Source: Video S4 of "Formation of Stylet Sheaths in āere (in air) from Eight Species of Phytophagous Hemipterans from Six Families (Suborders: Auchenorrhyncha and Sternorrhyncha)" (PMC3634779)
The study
The authors cage plant-feeding hemipteran insects in 'mock feeding chambers', Petri dishes closed by one stretched membrane with no plant tissue or diet behind it, and watch what the insects do at the membrane. In plants, these insects pierce tissue with a bundle of needle-like stylets and secrete saliva that sets into a tube (stylet sheath) around them.

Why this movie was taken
It covers the glassy-winged sharpshooter, Homalodisca vitripennis (Cicadellidae), from a laboratory colony. Three segments follow one another between text cards: segments 1 and 2 with clear plastic wrap, segment 3 with Parafilm. The insect is on one side of the membrane and open air is on the other. The paper lists this video under stereomicroscopy; no stain or fluorescent marker is mentioned. A clock is faintly visible at the end (00:02:30, probably h:min:s); whether it restarts in each segment is unsure. Scale and frame interval are not given.

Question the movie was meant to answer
What, if anything, happens at the membrane and on its air side when the insect probes, and does it look the same on the two membranes?

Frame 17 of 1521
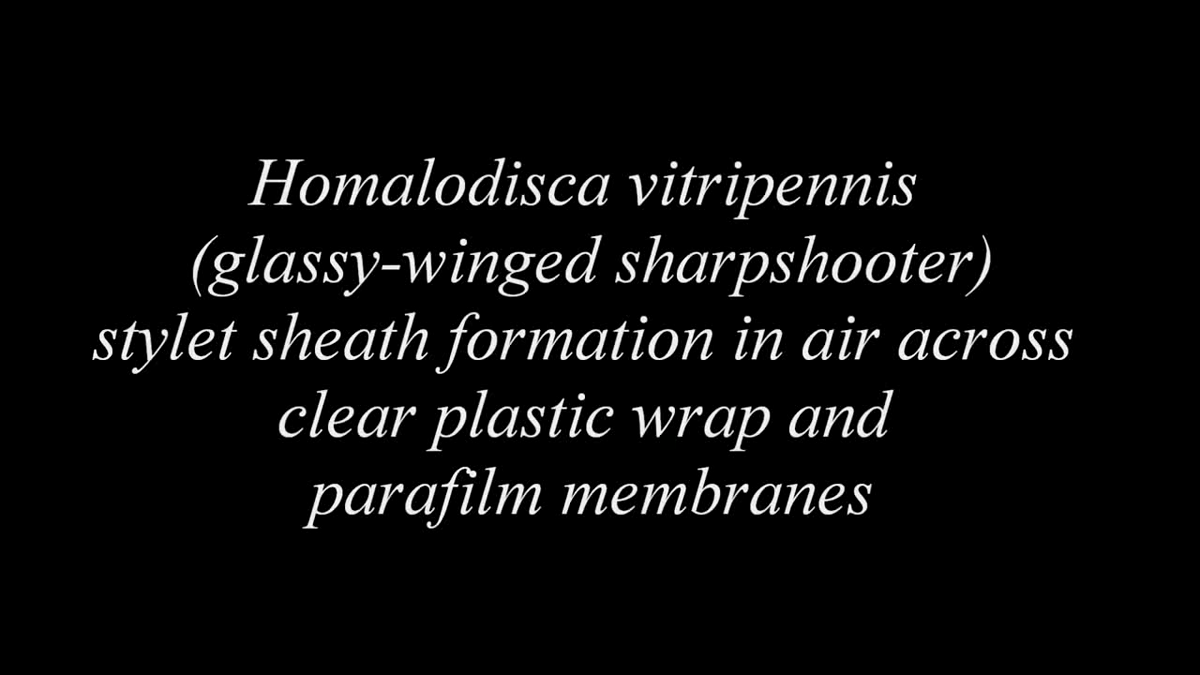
The glassy-winged sharpshooter is a xylem feeder that reaches plant vessels with four stylets guided by its labium. The outer mandibular pair pierces and anchors, while the inner maxillary pair interlocks to enclose a food canal and a narrower salivary canal. A salivary pump drives saliva out near the stylet tips, and a powerful cibarial pump in the head draws sap back. In plants, part of that saliva gels within seconds to minutes into a sheath, which probably braces the flexible stylets and seals the puncture against leakage and air entry. In aphids, sheath hardening has been linked to oxidation and disulfide cross-linking of a cysteine-rich sheath protein; whether sharpshooter saliva sets by the same chemistry is less certain.

The chamber removes plant cells, sap and diet, leaving the insect a membrane to pierce and air beyond it. If saliva still sets there into a tube around the stylets, then the insect's secretion and stylet movements, with air and perhaps contact with the membrane, are enough to build one. Comparing plastic wrap with Parafilm tests whether the surface matters.

So far only a title card is showing, with no insect, stylets or saliva in view. Its words "sheath formation in air" are the authors' claim, which the footage has yet to show.

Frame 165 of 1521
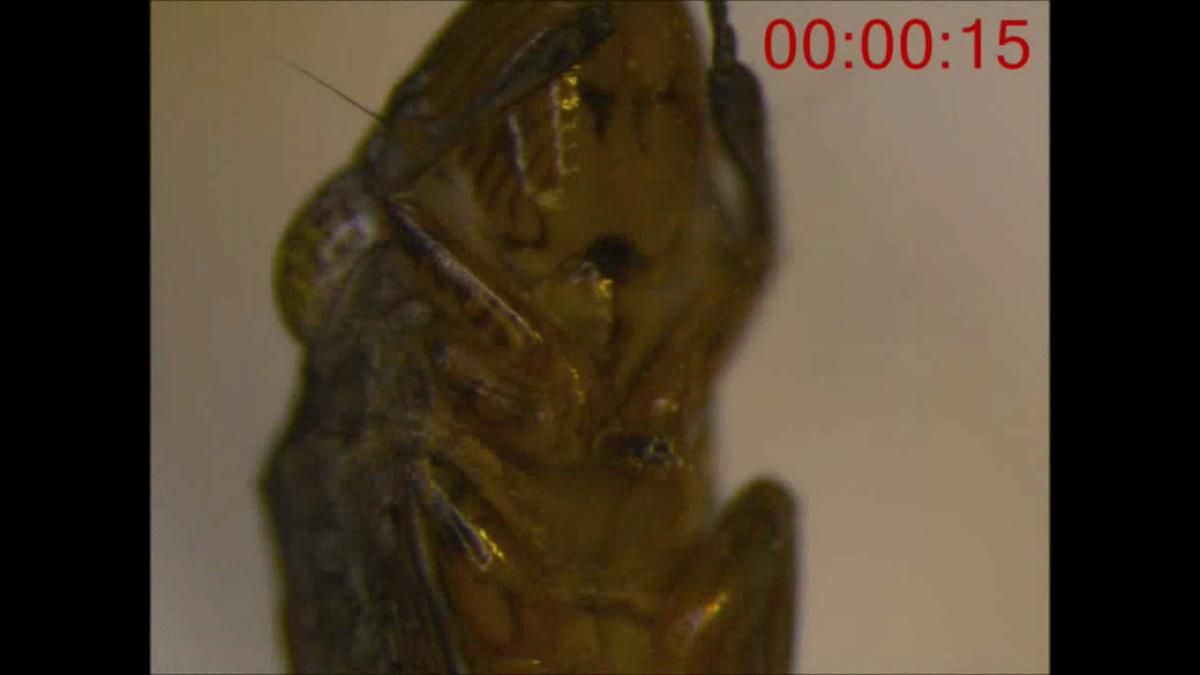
The sharpshooter is now at the membrane with its underside facing the viewer, a posture that would let it bring its labium against the plastic wrap and probe toward the air side. Its face is dominated by the swollen clypeus, with faint dark bars along its side. In sharpshooters this bulge houses the large dilator muscles of the cibarial pump, which a xylem feeder needs to draw sap held under tension. The bars probably mark where those muscles attach.

The labium should run back from the lower face between the forelegs. The small dark, glinting patch on the midline farther back could be its tip seen nearly end-on, but it could also be a leg joint.

I cannot make out any stylets, saliva or sheath on the air side at 15 s on the clock. With only one view of the animal so far, neither probing nor pumping can be judged, so sheath formation remains unshown.

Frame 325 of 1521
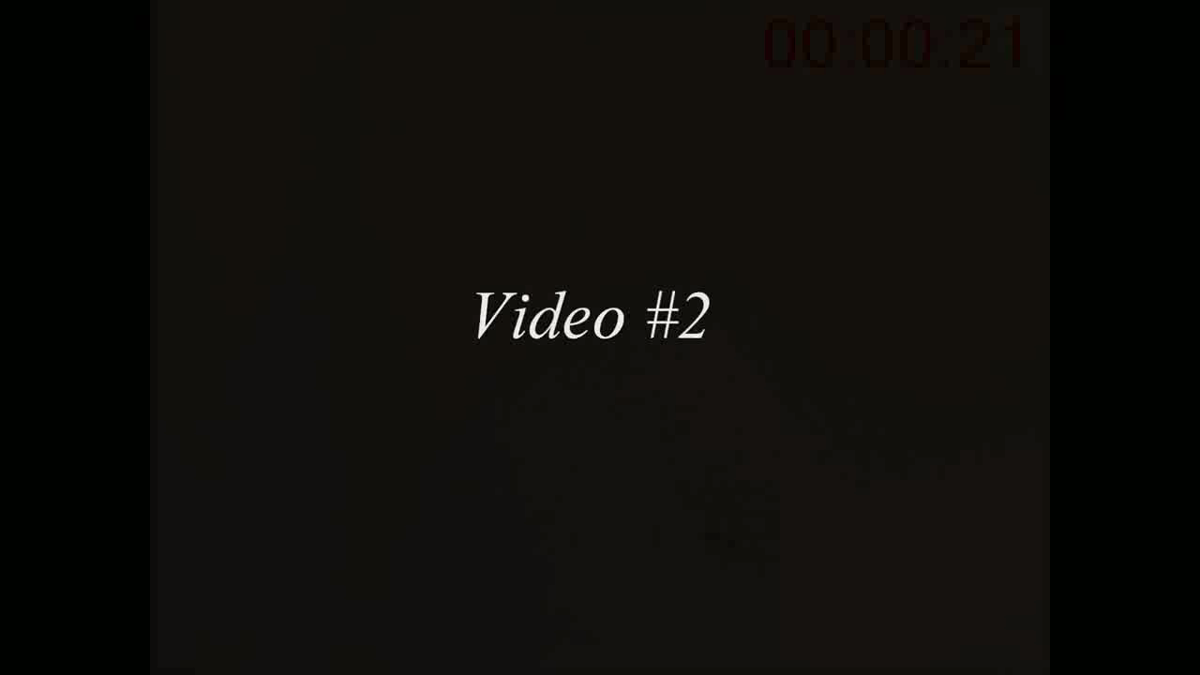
The sharpshooter breaks off and leaves within a fraction of a second, and a short rod of set saliva stays at the membrane. From 15 to 19 s it holds almost still, with a small, glassy, knobbly spur projecting past one edge of the dark patch at the end of the midline structure. Just before departure the spur looks longer and brighter against that dark tip, as if the labium were starting to slide off it. At 20 s the insect swings away, and the spur remains where it was while the body blurs past, so the two are clearly separate. That makes my leg-joint alternative unlikely: the patch was the labium tip with saliva on it.

The remaining deposit is elongated and beaded, with a rounded or looped end and a small separate flake near its other end. A beaded rod is what a sheath laid down drop by drop would leave; aphid sheaths show such a pearl-necklace form [PMC3462764]. The flake could be saliva from where the labium touched the membrane. If so, neither plant tissue nor sap was needed for this saliva to hold a shaped form.

The spur was already there when the insect came into view, so secretion and hardening went unseen. The stylets' withdrawal is too fast to resolve, and no hollow canal is visible.

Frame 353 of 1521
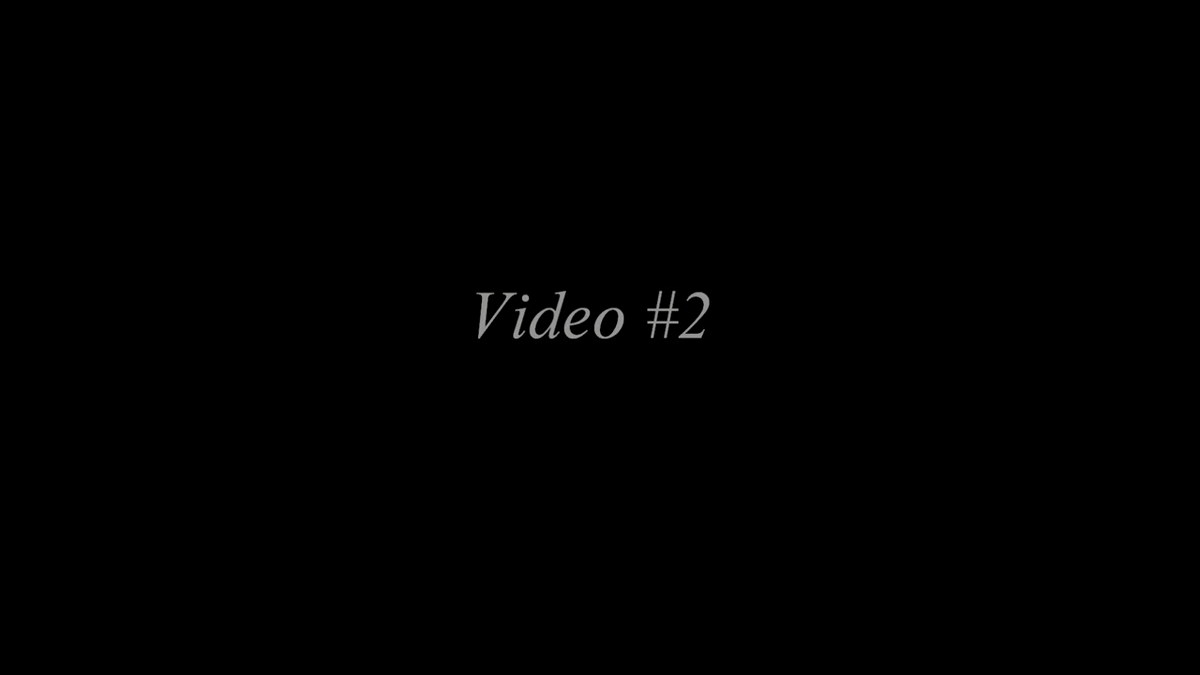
No sharpshooter, stylets or saliva are in view here: the first segment has faded out and only the second segment's card remains, so this interval adds nothing on whether the deposit was a sheath.

The next segment again uses plastic wrap, so it tests whether the result repeats rather than whether the surface matters. The first segment left the sequence open, because the deposit was probably already there when filming began. The stronger evidence would be saliva appearing on the air side while the labium is pressed to the membrane, then holding its shape as the stylets move within it or pull out. Fluid that spread, shrank or wicked along the plastic would instead suggest watery saliva that had not gelled. The card does not say whether this is the same insect or a new probe, so the two segments cannot yet be counted as independent.

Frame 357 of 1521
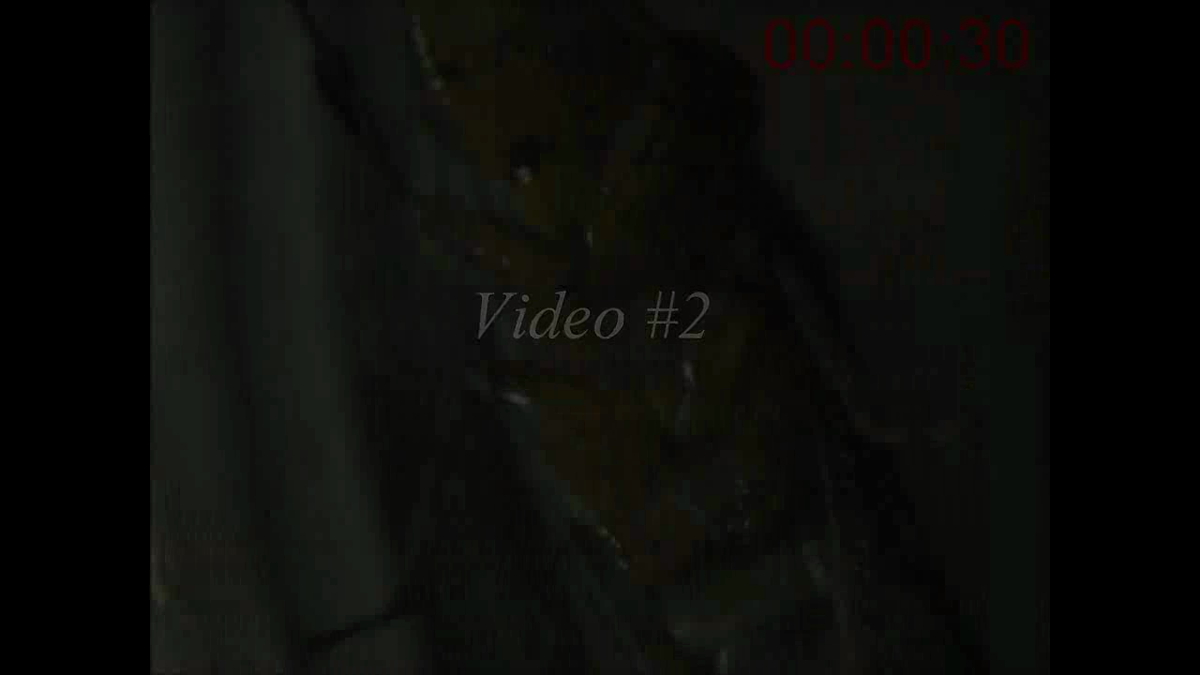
A sharpshooter is again lying against the plastic wrap with its underside toward the viewer, so its mouthparts could reach through to the air side, but I cannot yet tell whether it is probing. Its broad, paler ventral plates are coming into view as the second segment fades in. A dark spot with a bright glint sits among the plates near one end of the visible body. It resembles the patch that I took in the first segment to be the labium tip with its deposit, but it could equally be a leg joint or wet-looking cuticle.

No stylets, saliva or sheath can be made out, and the animal does not visibly move; the rising brightness is only the fade. The clock already reads 30 s, so this segment too may open after probing has begun, though it could mark time from something other than the start of a probe.

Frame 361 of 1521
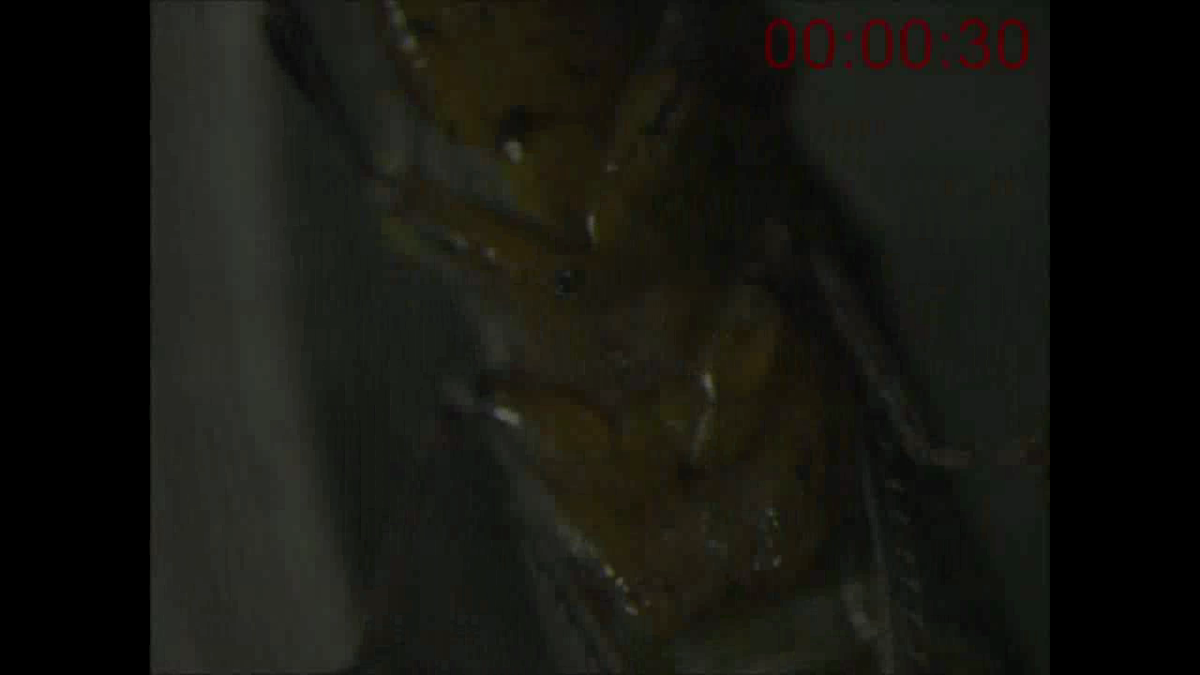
The sharpshooter stays still against the plastic wrap while the fade lifts, and its anatomy now gives a better, still tentative, idea of where it could be probing. A row of spines, typical of a leafhopper hind tibia, runs along a leg beside the rear of the body, so the head is probably at the opposite end. The tapering plate there is probably the lower face, and its narrow end points back between the forelegs, where the labium should lie. A small dark patch with fine glints sits just behind that narrow end, near the midline, and could be the labium tip, perhaps with saliva at it.

This makes the glinting spot I picked in the last note less likely to be the labium tip, because it seems to lie on the face itself. No stylets, sheath or flowing saliva can be made out, and the clock still reads 30 s, so neither probing nor secretion has been shown.

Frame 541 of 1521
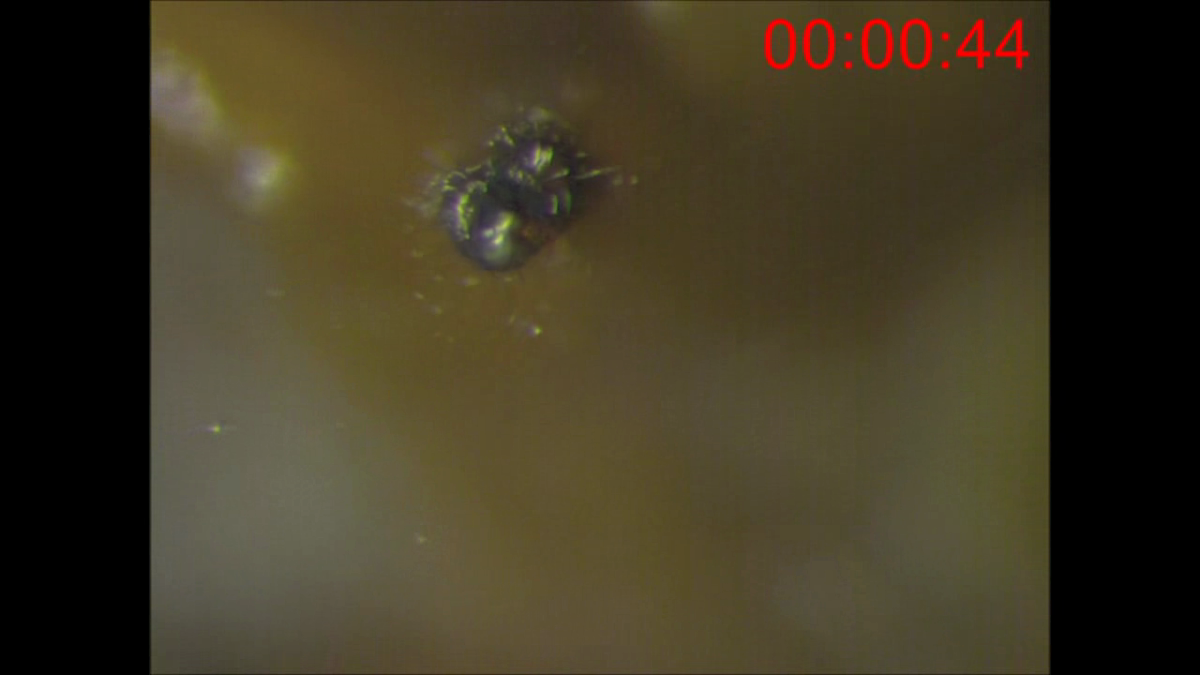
The sharpshooter is keeping its labium pressed to one site on the plastic wrap, and the dark, lobed body now standing out there is probably mostly the labium tip itself, with clear saliva over it. A cleft divides it into two lobes and fine spikes stand out around its rim, as expected of a leafhopper labium, which has a lengthwise groove for the stylets and sensory hairs toward its tip (described in other leafhoppers, PMC9848861). The smooth, glossy lower lobe and the bright ridges around the edge could be saliva coating the cuticle or squeezed out around the contact, seen against the dark tip behind.

This body is in focus together with small specks around it, while the underside behind blurs, so labium tip and saliva meet at or near the membrane. The specks could be stray saliva or marks in the plastic.

From 42 to 44 s nothing spreads or shrinks, which suits a settled probe and saliva that is not running. The lower lobe looks rounder and smoother than at 33 s, but magnification and focus also changed and about 8 s were cut out, so fresh saliva cannot be claimed.

The glossy material was already there at 31 s, so its start was missed again. No stylet or hollow sheath is resolved.

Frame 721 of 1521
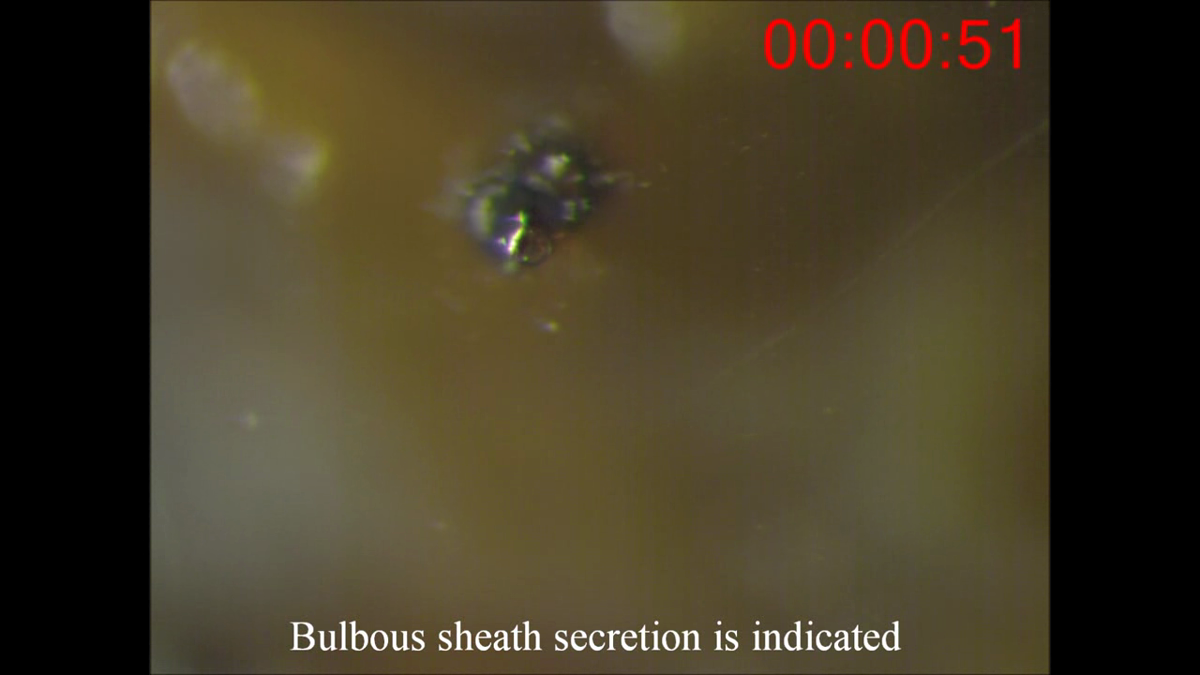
The sharpshooter's saliva stands off the plastic at this site, on the side toward the viewer. As the focus is moved at 46 s, the specks and most of the dark tip blur, and by 48 s a small, clear, thin-rimmed round body is sharp at the edge of the glossy lower lobe. At about 49 s the focus goes farther still: the round body blurs and a small, knobbly bit beside it sharpens instead. Saliva therefore occupies several depths, and the insect's underside blurs further through this change, so it probably projects away from the insect into the air, where the stylets would emerge. The authors' caption calls this a "bulbous sheath secretion".

In aphids, gel saliva is laid down as successive drops through which the stylets advance [PMC3462764], so a bulb and a knob at different depths could be successive portions of a short sheath seen nearly end-on. A trapped air bubble or a rim of hollow sheath could look similar.

The bulb holds its place to 51 s, without running or clearly growing, which fits gel better than free fluid. However, it came into view with the refocus, so its secretion was not seen. The lower lobe's look also changes with focus, so its earlier rounding is no evidence of added saliva.

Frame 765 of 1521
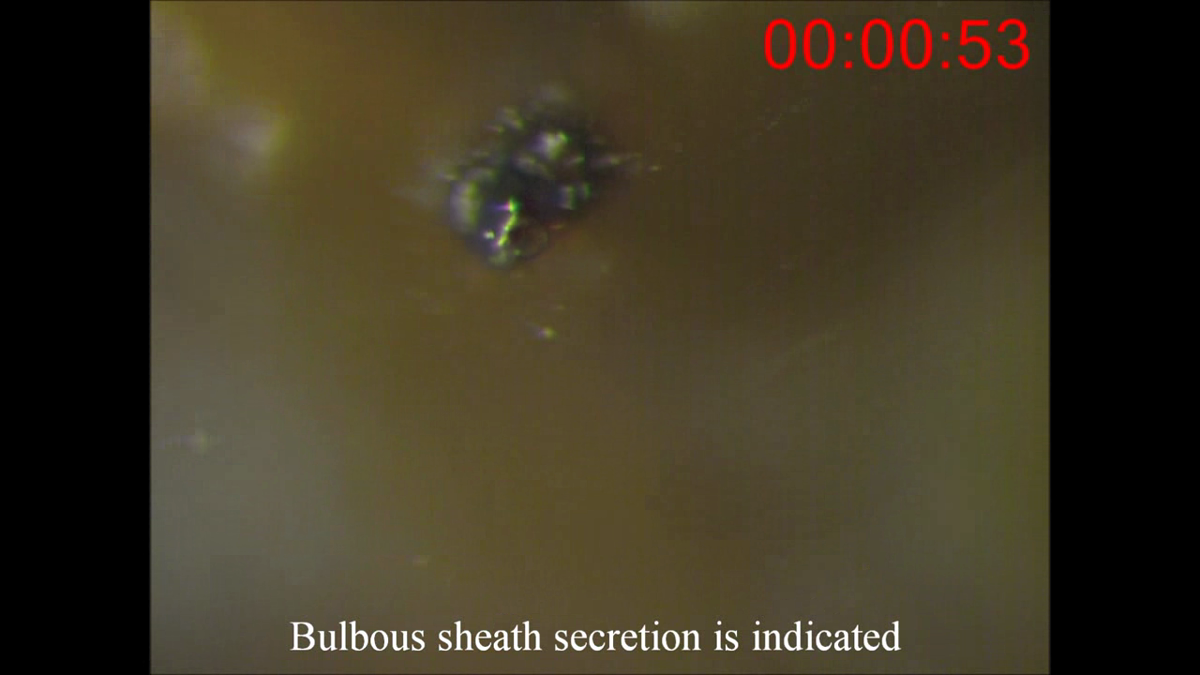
The sharpshooter keeps its labium at the same site and its saliva holds its form from 51 to 53 s, with no change I can assign to secretion or stylet movement. Beside the thin-rimmed bulb, the glossy lobe carries a bright streak with a small separate spot next to it. Both are present throughout; the spot only stands out more clearly from about 52 s, as magnification and focus are adjusted, so it is not evidence of swelling or tilting.

The bulb looks larger, but so does its distance from the nearby speck, by about the same factor, so I see no real growth. It keeps a thin rim and clear center, which still fits a saliva bulb, a bubble or an open sheath end. Two seconds without running or collapsing weakly supports gel, but viscous fluid could also hold still this long.

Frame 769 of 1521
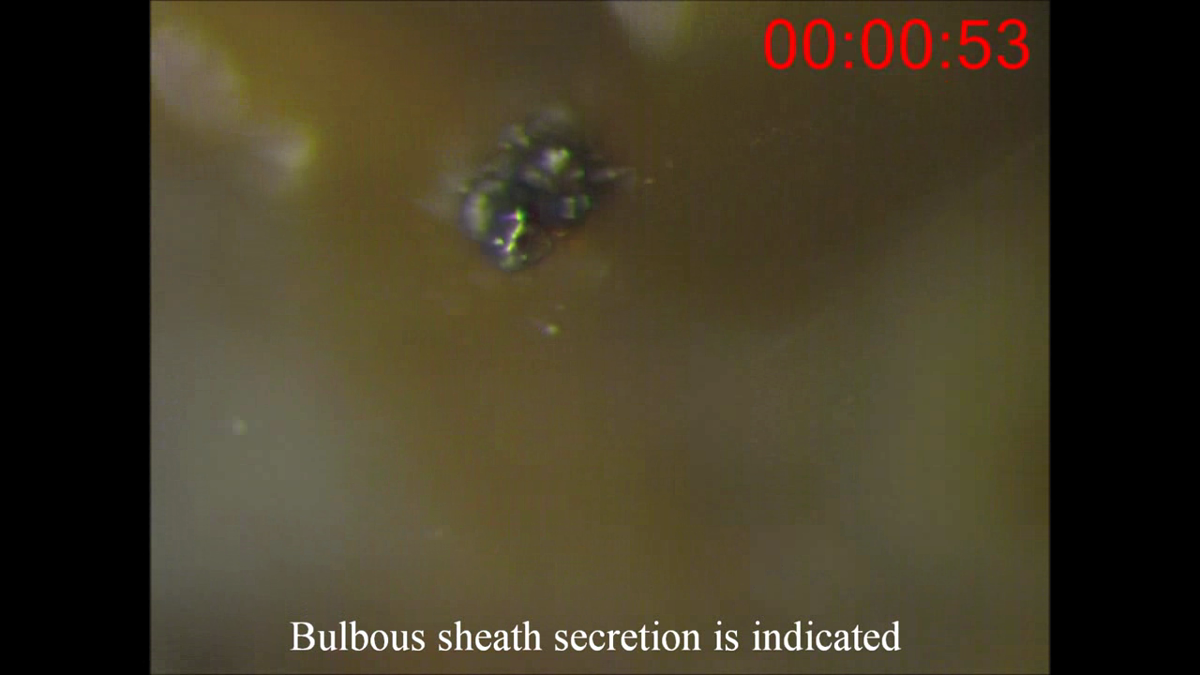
The sharpshooter and its saliva show no change of their own in this fraction of a second. Magnification drops by about a tenth, and the dark labium tip, the saliva over it, the nearby specks and the blurred parts of the body behind all draw together by roughly that proportion. The insect therefore seems to be holding still against the plastic wrap, with no sign that it is withdrawing from the site.

The bulb keeps its place at the edge of the glossy lobe, and its faint rim reflects focus rather than collapse or spreading. The streak and its neighbouring spot of glint also persist. The interval is too short to help separate gel from thick fluid.

